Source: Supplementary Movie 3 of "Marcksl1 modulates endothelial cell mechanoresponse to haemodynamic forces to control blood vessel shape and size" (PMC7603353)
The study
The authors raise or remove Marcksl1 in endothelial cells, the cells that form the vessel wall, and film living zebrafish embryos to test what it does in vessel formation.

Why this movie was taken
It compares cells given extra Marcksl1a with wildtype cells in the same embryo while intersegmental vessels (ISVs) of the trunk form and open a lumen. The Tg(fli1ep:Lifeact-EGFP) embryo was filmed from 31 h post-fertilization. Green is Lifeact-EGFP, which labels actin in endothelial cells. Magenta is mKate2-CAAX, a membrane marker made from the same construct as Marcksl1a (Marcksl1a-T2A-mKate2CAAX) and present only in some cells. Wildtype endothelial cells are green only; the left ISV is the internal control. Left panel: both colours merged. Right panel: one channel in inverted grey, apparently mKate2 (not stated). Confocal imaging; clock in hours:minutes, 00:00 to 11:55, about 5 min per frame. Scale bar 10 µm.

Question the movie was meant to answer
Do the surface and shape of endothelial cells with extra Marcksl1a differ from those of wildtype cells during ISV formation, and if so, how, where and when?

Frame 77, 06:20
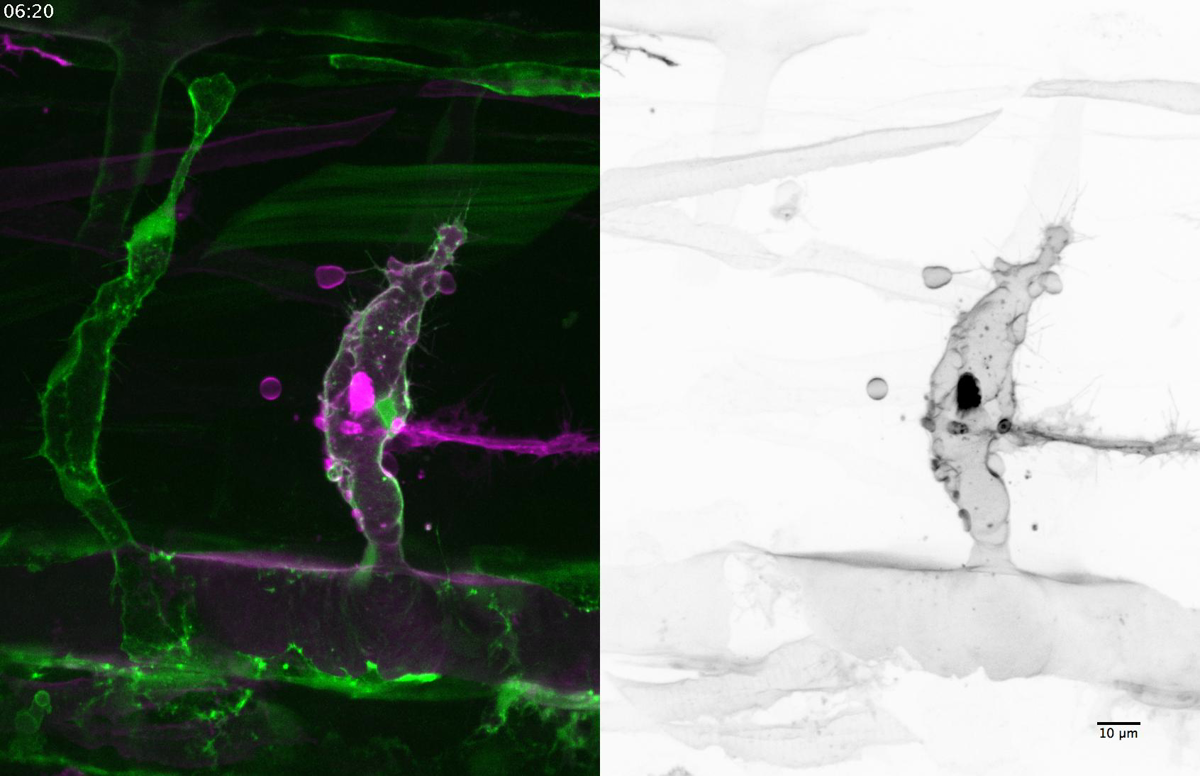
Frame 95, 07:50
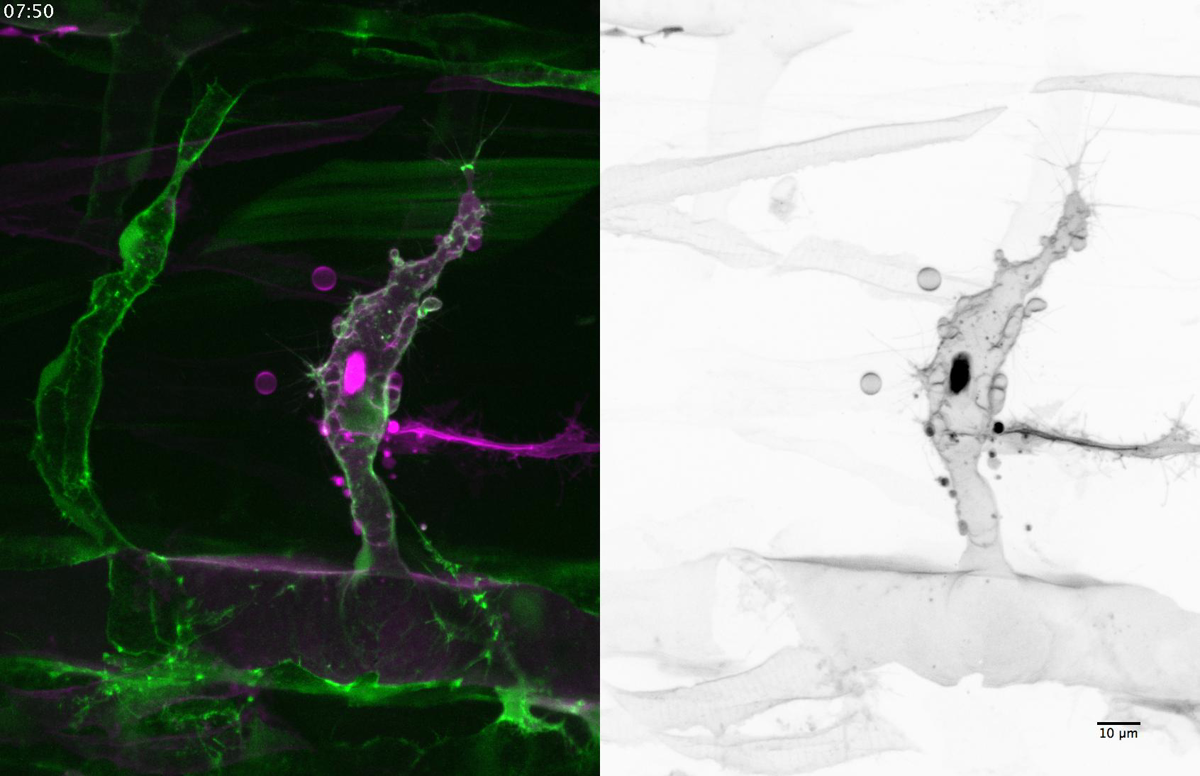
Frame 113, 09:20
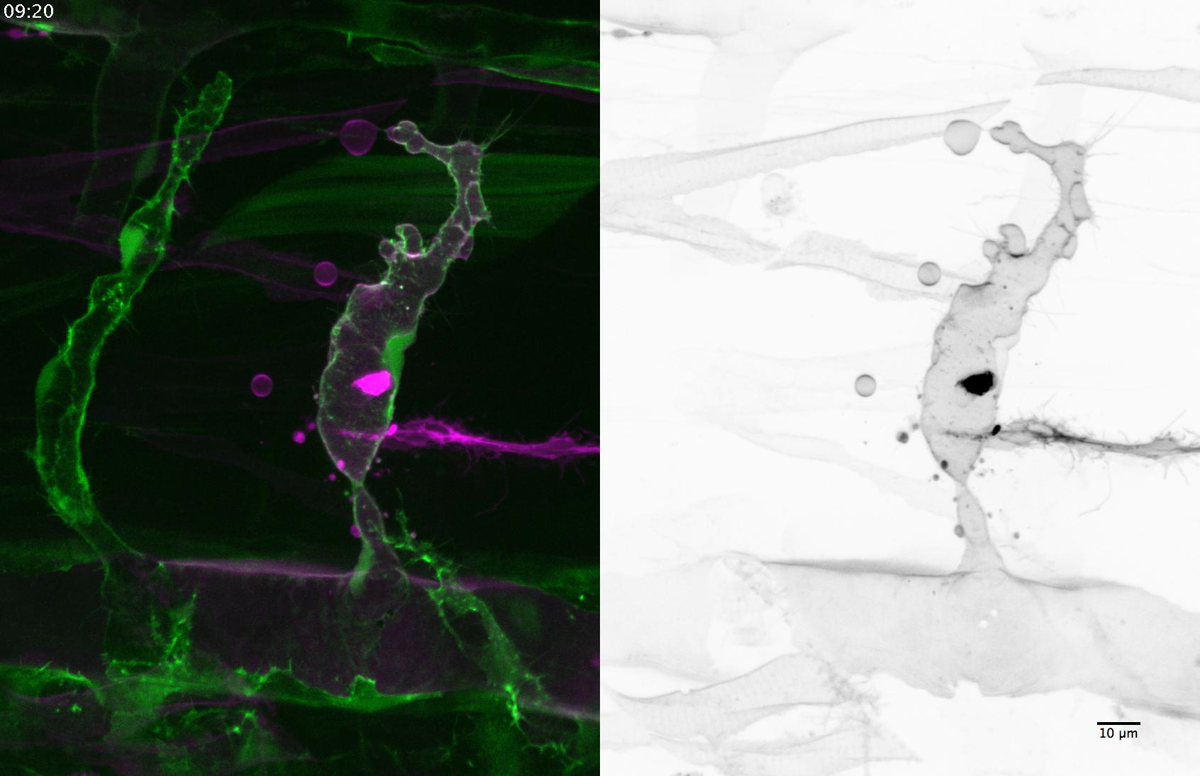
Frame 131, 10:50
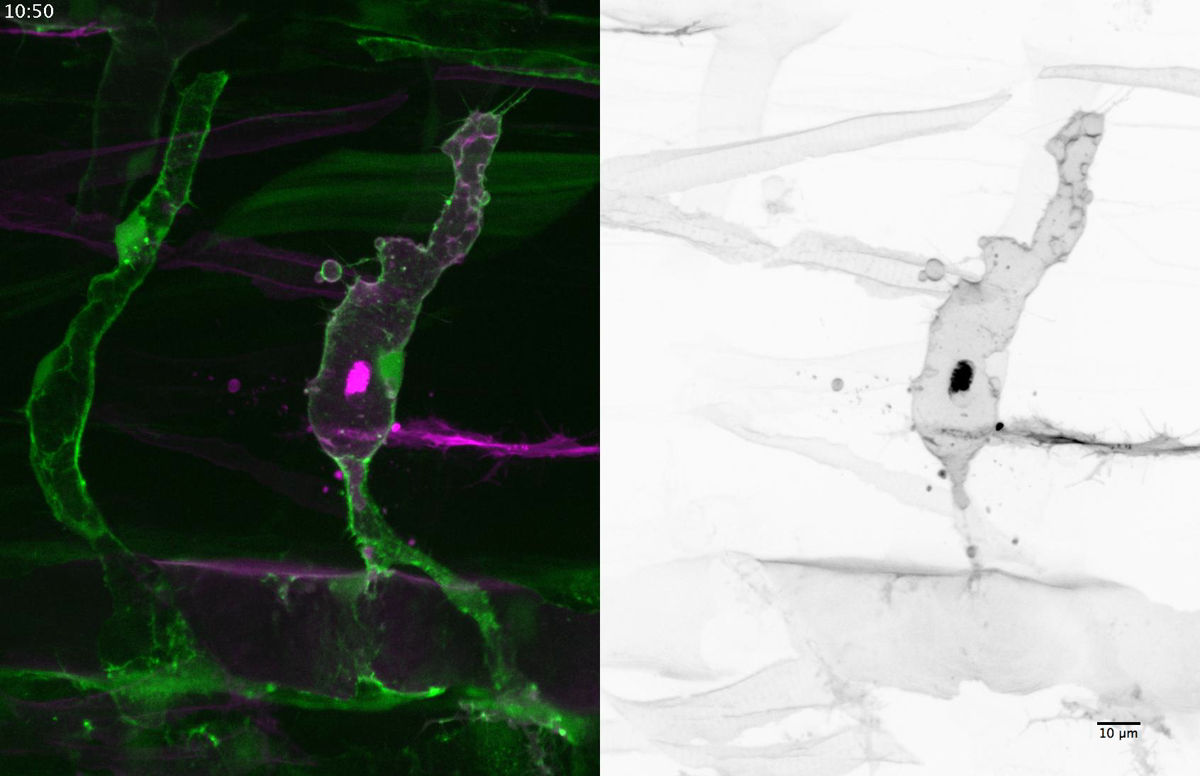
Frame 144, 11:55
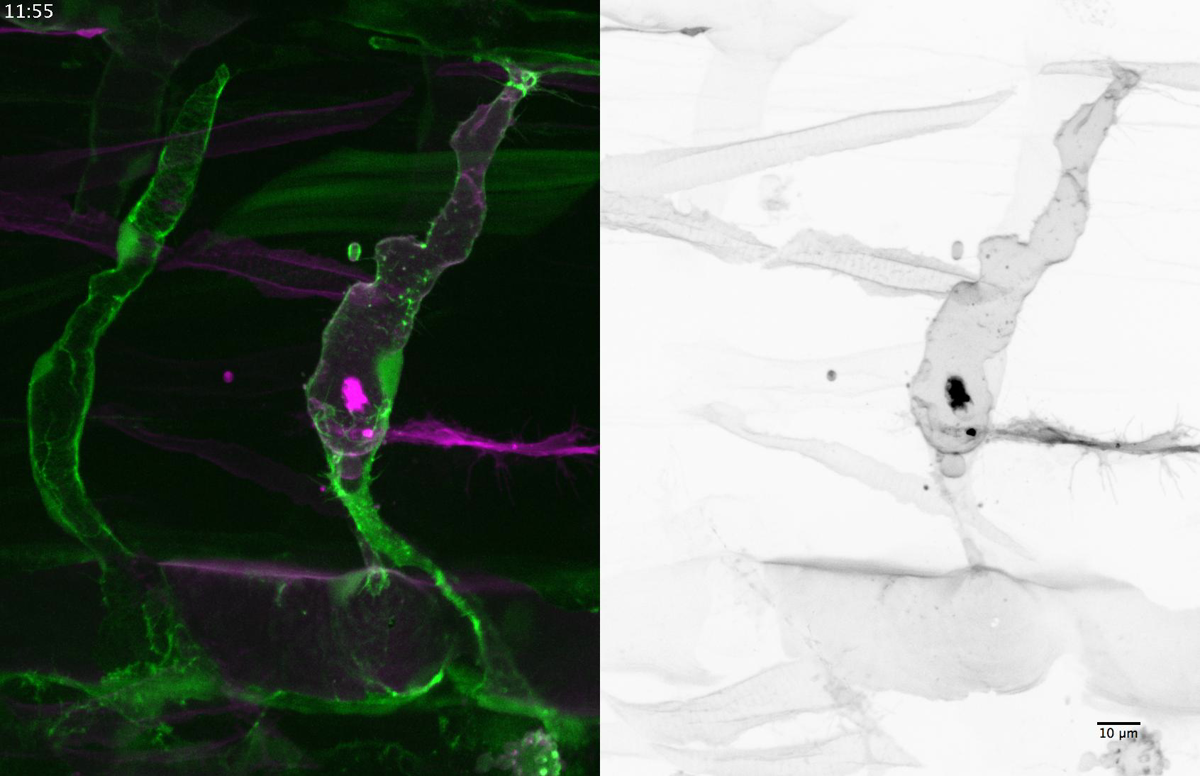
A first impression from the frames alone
A long-isolated, Lifeact-poor sphere gains an actin coat after a vessel strand reaches it. This sphere stays Lifeact-poor for hours. Around 10:20 a Lifeact-bright strand from the shoulder approaches, the sphere gains a Lifeact coat by 10:50, and it then shrinks by 11:30-11:55. A sealed vesicle would not be expected to acquire new Lifeact-EGFP. Inference: either the sphere refuses or never fully separated, or the parent cell wraps it with an actin-rich cup and engulfs its own shed membrane. Both would be unusual.

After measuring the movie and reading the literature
One dormant vessel bleb regains actin after hours
One of two bubbles followed beside a Marcksl1a-overexpressing vessel sat without detectable actin marker for about three hours, then gained an actin coat from the time a lasting strand from the vessel reached it, blebbed again, moved towards the vessel and shrank.

The observation is real: one event, in one of two spheres followed. What it means is less certain: passage of cytoplasm, true severance and contact in depth could not be tested on this projected movie.

A Marcksl1a-overexpressing endothelial cell pushes out a long basal protrusion at frames 68-69, tied to the vessel shoulder by a Lifeact-positive thread, measurable in every frame to 83. It rounds into a sphere about 5 µm across. For some 3 h 10 min its rim carries membrane label but essentially no Lifeact: 2-5 grey levels, against 56-80 for mKate2 (two contaminated frames excepted).

At 10:15 (frame 124) a Lifeact strand reaches the sphere and stays. In the same five-minute step the rim begins to brighten, from 4 to 54 grey levels by frame 129, with mKate2 unchanged. Summed Lifeact rises from about 1,000 to over 50,000 by frame 136. The sphere throws out actin-poor secondary blebs, then jumps towards the vessel at frame 137 and nearly halves in area. It ends as a separate coated body.

With no measurable Lifeact pool beforehand, the marker was probably imported (inference). Engulfment should add membrane; mKate2 stays flat and the whole rim is raised by frame 126. But the near side leads at first and dominates later, so a thin, poorly labelled cup remains possible. Restored cytoplasmic continuity fits best, and what follows resembles the paper's bleb cycle, in which actin envelops the bleb and it retracts.

Contact alone is not shown to be the cause. Strand-like signal near the margin at frames 116, 117 and 120 brought no coat, and the coat persists at frames 142-144 with no clear strand.

Whether the sphere ever separated is open. The median of frames 100-110 shows a faint strand on the later bearing, above the opposite-side control; frames 90-99 and 111-122 do not exceed that control. Movie 4 threads fade strongly while attached. I favour a reopened tether over fresh fusion, but only modestly.

The second sphere stayed Lifeact-free in nine sampled frames and fragmented. One case each cannot show that reconnection decides fate. None of four other movies repeats the sequence, though most are too short.

The source paper reports persistent, retracting and tethered blebs (Figs. 5, 6), but I found no late rescue there. Blebbisomes and reabsorbed embryo fragments are relatives only. What is new is a single suggestive case, which faster z-stacks and bleaching during contact could settle.

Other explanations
1. Parent cell wraps and engulfs the sphere (about 13%). For: actin-rich coat after contact; near-side lead at f124-125 and bias at f128-129. Against: a cup should add mKate2-labelled membrane, yet the ring does not rise to f129; summed mKate2 rises only from 25.9k to at most 31.0k at f130; all sectors raised by f126; the body makes its own secondary blebs. Sparse label in the cup could hide it; no phagosome marker.
2. Autonomous vesicle rebuilding its cortex (about 4%). For: blebbisomes bleb after release; the coat persists at f142-144 without a clear strand. Against: summed Lifeact rises more than 20-fold from near background (the exact fold depends on that near-zero baseline), starting with the strand.
3. Another Lifeact-positive cell covers it (about 4%). Against: no such body seen arriving; strand runs to the shoulder.
4. Depth overlap, focus, bleed-through or display artefact (about 4%). Against: gradual multi-frame rise confined to the sphere, mKate2 stable. Not excluded: overlap in depth, since z-stacks are unavailable. Late saturation affects amplitude only.

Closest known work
Nearest, opened: PMC7603353 (source): same actin coat then retraction, same tethered blebs. Left as new: one bleb with an hours-long actin-less state and a late coat starting with a lasting strand.
PMC11906356 (blebbisomes; opened, passages): large released vesicles that keep blebbing; they contain actin and are self-sufficient, whereas here Lifeact was probably imported.
PMC8836137 (human embryo fragments, review; opened, passages): extruded fragments can be reabsorbed into blastomeres; other tissue, no tether or actin coat in the passages read.
PMC12491826 (airinemes; abstract only): vesicle-tipped protrusions pulled by macrophages.
PMC10110397 (endothelial membrane cysts, kugeln; abstract only): related spheres, details not checked.
PMC4632591 (bleb retraction model; abstract only): cortex reforms and pulls membrane back.
Eight searches found no endothelial bleb re-coated after hours; coverage is openly licensed titles and abstracts.

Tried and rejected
Automatic segmentation in a check picked a muscle fibre from f125; replaced by the boxed version in a check, which failed at f140-141. The red channel could not test the gap because a magenta fibre crosses behind the sphere. Drift registration on muscle fibres was inconsistent, so pulling before f136 is not claimed. Single-frame strand detection was near control noise in most dormant frames; time-medians were used, but their opposite-side control reaches z 7.5, so only f100-110 counts as a detected strand. Ring values at f88-89 rejected (neighbouring bleb). Movie 4 judged by eye only.

